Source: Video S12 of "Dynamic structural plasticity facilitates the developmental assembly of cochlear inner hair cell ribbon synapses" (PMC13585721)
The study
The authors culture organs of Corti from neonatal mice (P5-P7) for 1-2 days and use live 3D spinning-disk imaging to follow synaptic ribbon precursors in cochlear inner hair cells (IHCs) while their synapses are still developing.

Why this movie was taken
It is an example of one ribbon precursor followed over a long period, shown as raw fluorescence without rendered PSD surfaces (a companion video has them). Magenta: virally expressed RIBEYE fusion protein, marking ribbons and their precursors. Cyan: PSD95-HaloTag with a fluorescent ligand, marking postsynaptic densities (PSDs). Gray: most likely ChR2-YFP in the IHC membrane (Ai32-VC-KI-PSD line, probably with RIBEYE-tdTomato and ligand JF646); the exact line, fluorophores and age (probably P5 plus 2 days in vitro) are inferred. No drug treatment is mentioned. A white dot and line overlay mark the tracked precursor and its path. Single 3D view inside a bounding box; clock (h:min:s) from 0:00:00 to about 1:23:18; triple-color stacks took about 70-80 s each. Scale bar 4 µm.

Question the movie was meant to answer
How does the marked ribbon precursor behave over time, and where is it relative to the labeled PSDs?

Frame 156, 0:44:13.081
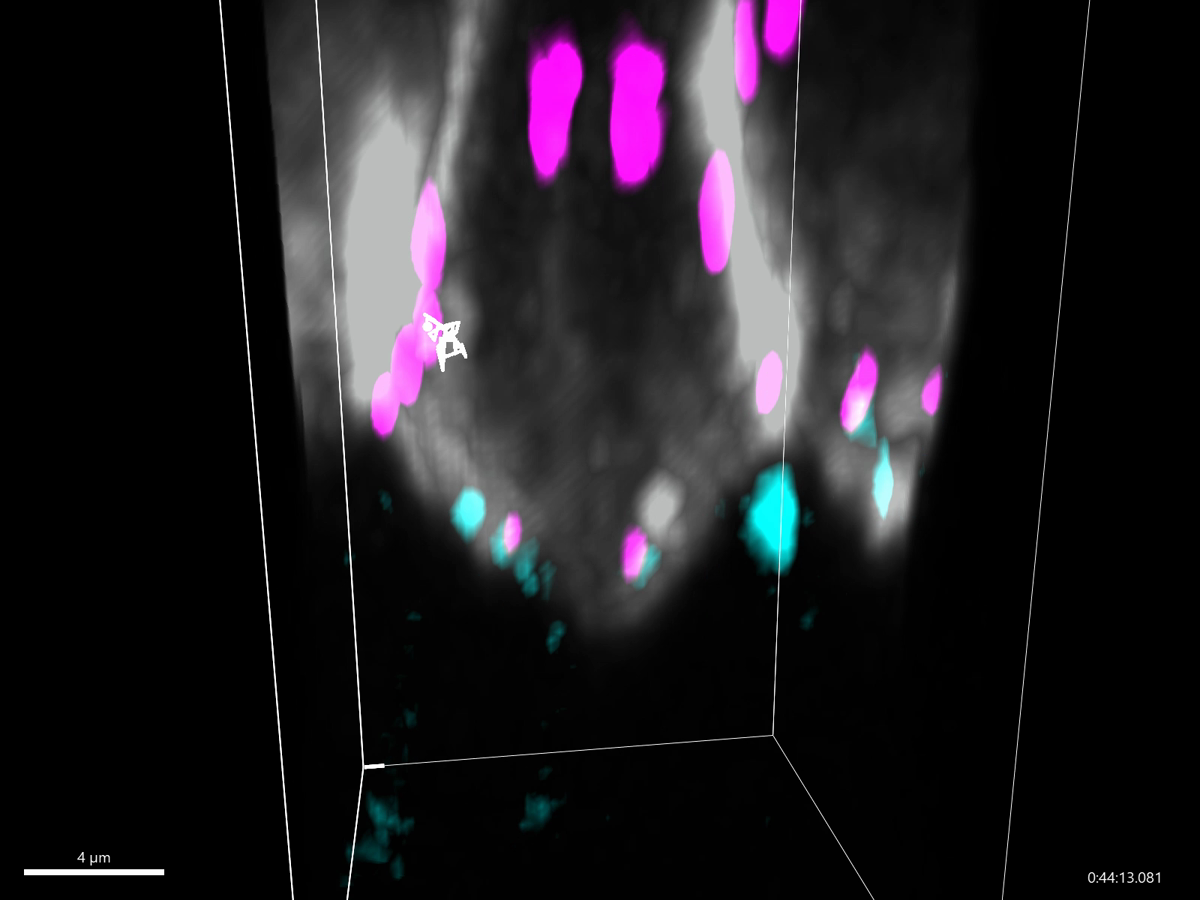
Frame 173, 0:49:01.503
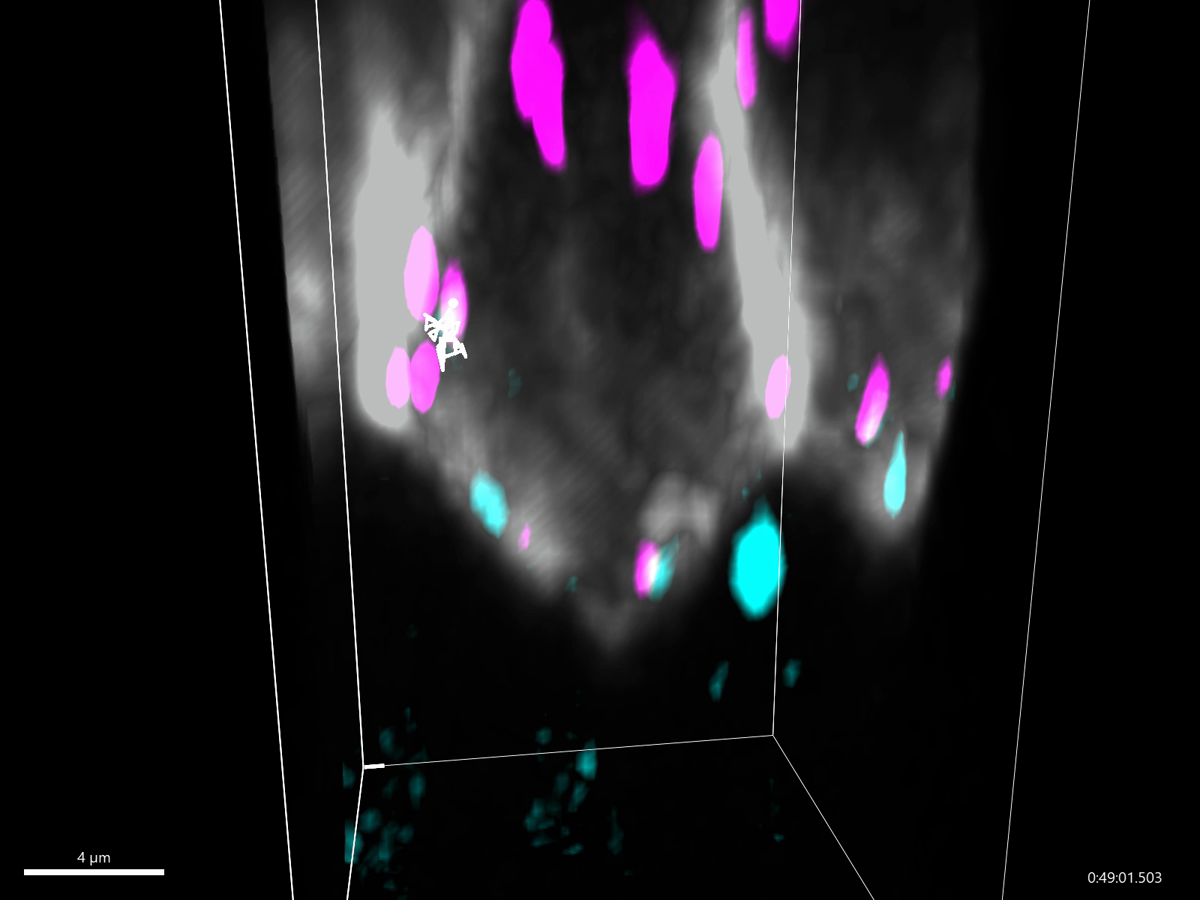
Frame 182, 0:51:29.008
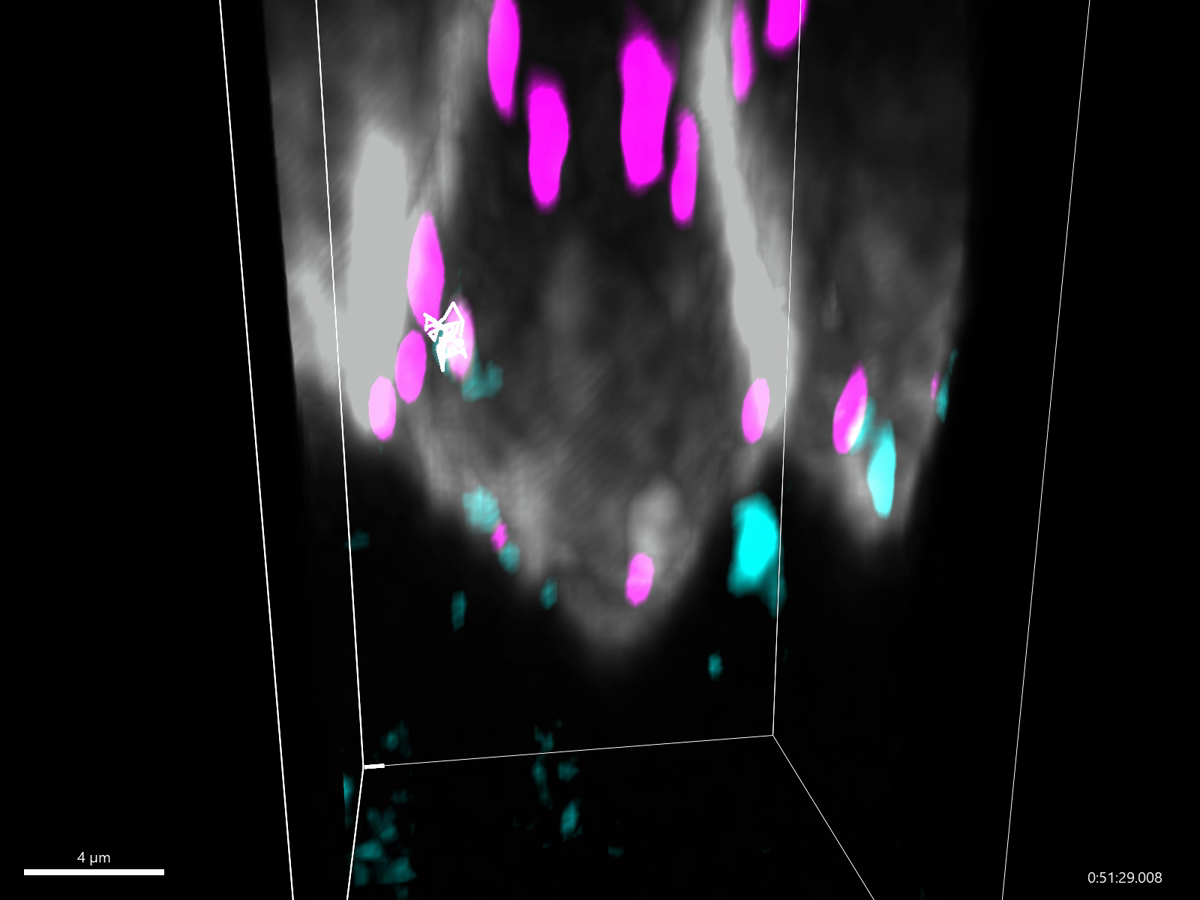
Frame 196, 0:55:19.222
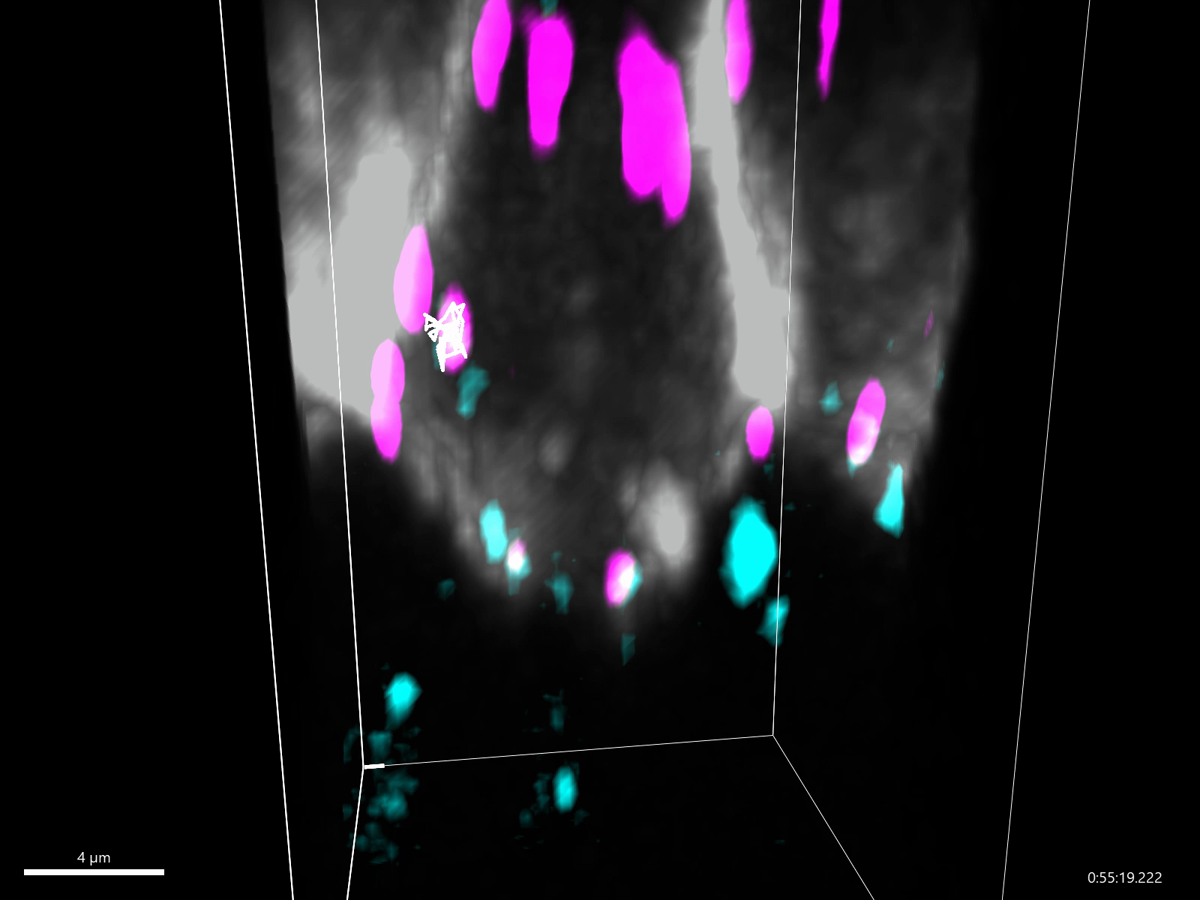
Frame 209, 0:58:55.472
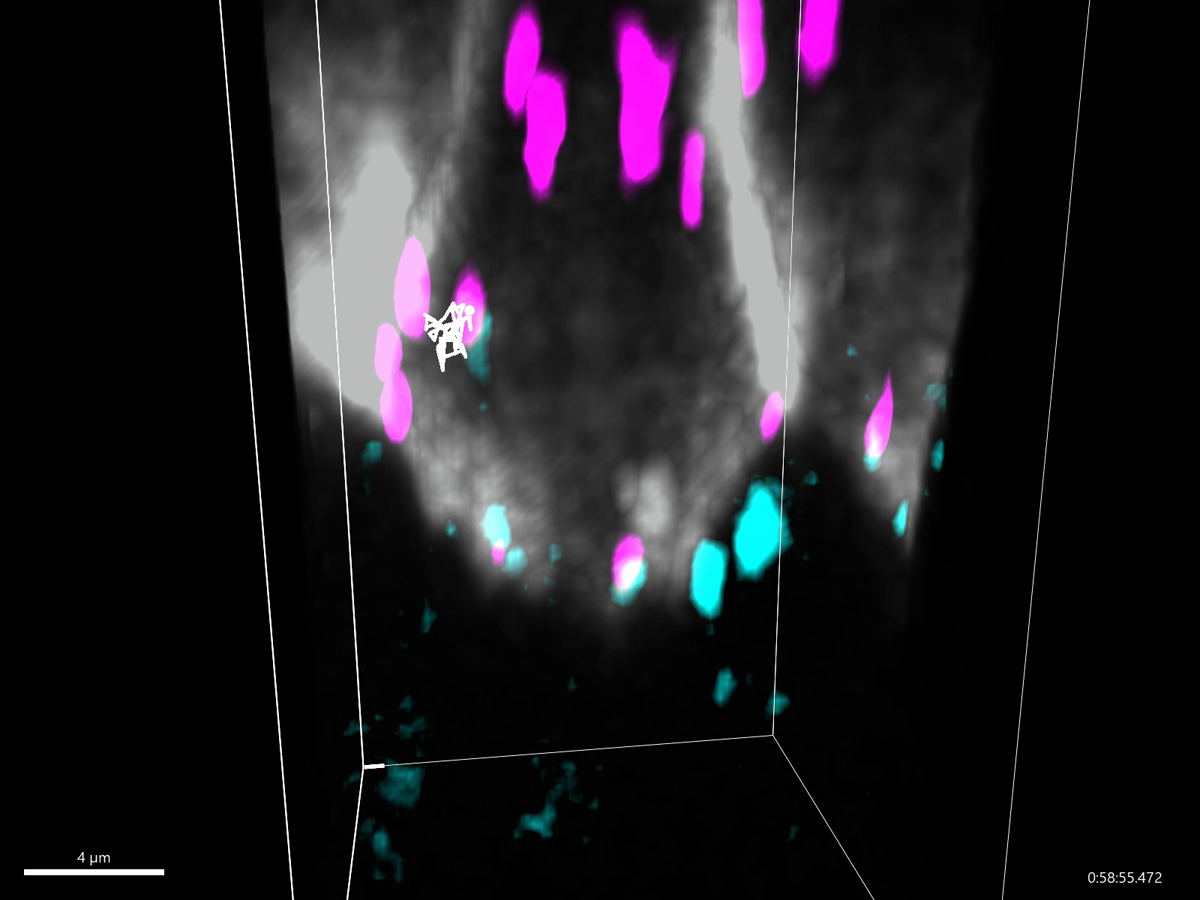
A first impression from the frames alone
The escape is preceded by about 20 minutes of stepwise inward creep, so it is not a sudden release. The notes and summary call the escape abrupt. Across the contact sheets the precursor is nearest the flank around frames 112-156. It then lies further inward, with reversals, at frames 173, 180, 206, 219, 223 and 231. By my rough estimate it has shifted about 2 µm before the large basal drop seen by frame 240. The lateral RIBEYE bodies stay level or move slightly outward over the same period, so whole-cell drift does not explain it. The earlier cage movements cancelled out, whereas these partly add up. Inference: the tether or cage may loosen or be remodelled gradually, or the cage itself may be carried inward, before fast transport begins. This would change the model from a single unbinding event to a biased, ratchet-like preparatory phase.

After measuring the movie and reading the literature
Ribbon shifts inward before leaving, once
In one young mouse hearing cell, one synaptic ribbon shifted inward by about one micrometre over roughly 15 minutes before it travelled away, but this shift cannot be told apart from ordinary wandering or from movement of the whole synapse, so a slowly loosening tether is not shown.

The first reader proposed that this ribbon precursor did not leave its synapse suddenly but crept inward for about 20 minutes, as if its tether were loosening. The movement is partly there. Its meaning cannot be decided from this movie: the needed test, ribbon-to-PSD distance in 3D, cannot be run on a projection, and this is one departure in one cell.

I reduced the file to its 69 real stacks and followed the authors' track dot. For 30 minutes the ribbon wandered around a fixed position (±0.3 µm). It then spent about 15 minutes nearer the flank, returned, and by 56-61 minutes lay 0.65 µm inward of its original average. From outermost to last resting position the shift is about 1.25 µm, about half of it return from the outward excursion. The rest of the reader's 2 µm comes after departure. The wall did not move and a neighbouring body moved outward, so drift is not the cause.

Whether it is directed is open. Steps reverse often, and persistent wandering fits as well as a two-slope trend; the probability of such a shift runs from 0.01 to 0.30 with the persistence assumed. The two controls disagree: a non-escaping body drifted about 1.35 µm, while the attached ribbon of Video 7 stayed within 0.73 µm sideways.

The receptor side gives a mixed answer. In Video 11, the same recording, the authors' PSD surface overlaps or touches the ribbon in 17 of 17 stacks from 34 to 50, and moves inward 0.7-1.1 µm with it. Against this, raw PSD signal on the ribbon is intermittent, absent at stacks 41, 46 and 47, and within 0.1 µm in only 10 of 17; an earlier, track-contaminated segmentation had the PSD stationary; and a PSD patch touches the ribbon again at stack 52. Raw contact was just as patchy at stacks 13-33, long before departure, so it does not show steady loosening either. Shared synapse movement is thus likely but partial, and a small slide of the ribbon towards the inner PSD edge remains possible. Some of the motion may run along the front or back membrane; this is inference.

The paper reports coupled ribbon/PSD movement (Figure S7), a velocity peak at detachment and slow walking modes. Earlier work from the group describes confined, slow and stop-and-go motion. No passage read describes a slow lead-in; main figure images were unavailable. What is left as new is one measured inward shift before one departure, cause untested. The 23 exchange traces, with 3D ribbon and PSD coordinates, could settle it.

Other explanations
(1) Gradual loosening or ratchet-like creep of the ribbon off its PSD, about 20%. For: ribbon leads the PSD by 0.1-0.36 µm (0.66 in the rejected segmentation) in the last five stacks; raw overlap lower late than in stacks 0-12. Against: reversals; overlap equally low in stacks 13-33; overlap back to 0.74 at stack 49.
(2) Anchoring site and PSD carried inward together before release (the reader's 'cage carried inward'), about 20%. For: PSD surface shift. Against: weak step correlation; intermittent raw contact.
(3) Abrupt release only, with no change beforehand, about 8%: constant-then-jump fits poorly, and the 0.87 µm step at stacks 50-51 is not exceptional (95th percentile 0.79, maximum 0.97).
(4) Whole-cell or display drift, about 2%: wall stationary, lateral body moves the other way, authors drift-corrected.
Cutting across all of these: part of the 'inward' motion may run along the front or back membrane. A PSD lies outside the cell, so a PSD at that x suggests it. Inference; no depth.

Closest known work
Nearest: PMC13585721, the source (opened). Same: ribbon/PSD co-mobility (Figure S7), confinement at the active zone (alpha 0.24), velocity peak at detachment, slow walking. Left as new: only a measured inward shift of about 1.25 µm preceding one departure, cause unknown.
PMC11042220 (opened, passages): same group; saltatory, slow continuous and confined motion with stop-and-go velocity. No PSD-referenced lead-in in the passages read.
PMC12286606 (opened, passages): zebrafish precursors mostly confined (79.8% of tracks), some directed, with stalling, switching and reversals; no analysis of departure from a PSD in the passages read.
PMC10998851 (opened, passages): ribbon speed rises after kainate or noise, read as unanchoring; about 5 min sampling, no single-ribbon lead-in.
PMC5547071 (abstract only): RIBEYE turnover by FRAP in zebrafish.

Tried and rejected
Constant, single-trend and one-jump models (BIC -92, -89, -113). Whole-cell drift. Wall edge at ribbon height, captured by overlay and bodies. First PSD segmentation, contaminated by the drawn track; it went against co-movement. My first-draft claim of contact until stack 50 and clean separation at 51: weakened by raw pixels, now limited to the authors' surfaces. My first-draft 1.6 µm body drift to stack 20: replaced by 1.35 µm over unmerged stacks. The raw contact test is itself limited: it masks the track, fails where PSD is fully under the ribbon or near bright flank grey (stacks 34-37), and misses dim PSD signal; it does detect clear overlap (13 of 13 stacks in 0-12) and reads near zero after departure (0.00 in 55-59). The two lower lateral bodies overlap others and were not tracked with confidence. The basal drop at stacks 54-55 is about 2.2 µm from body centroids.

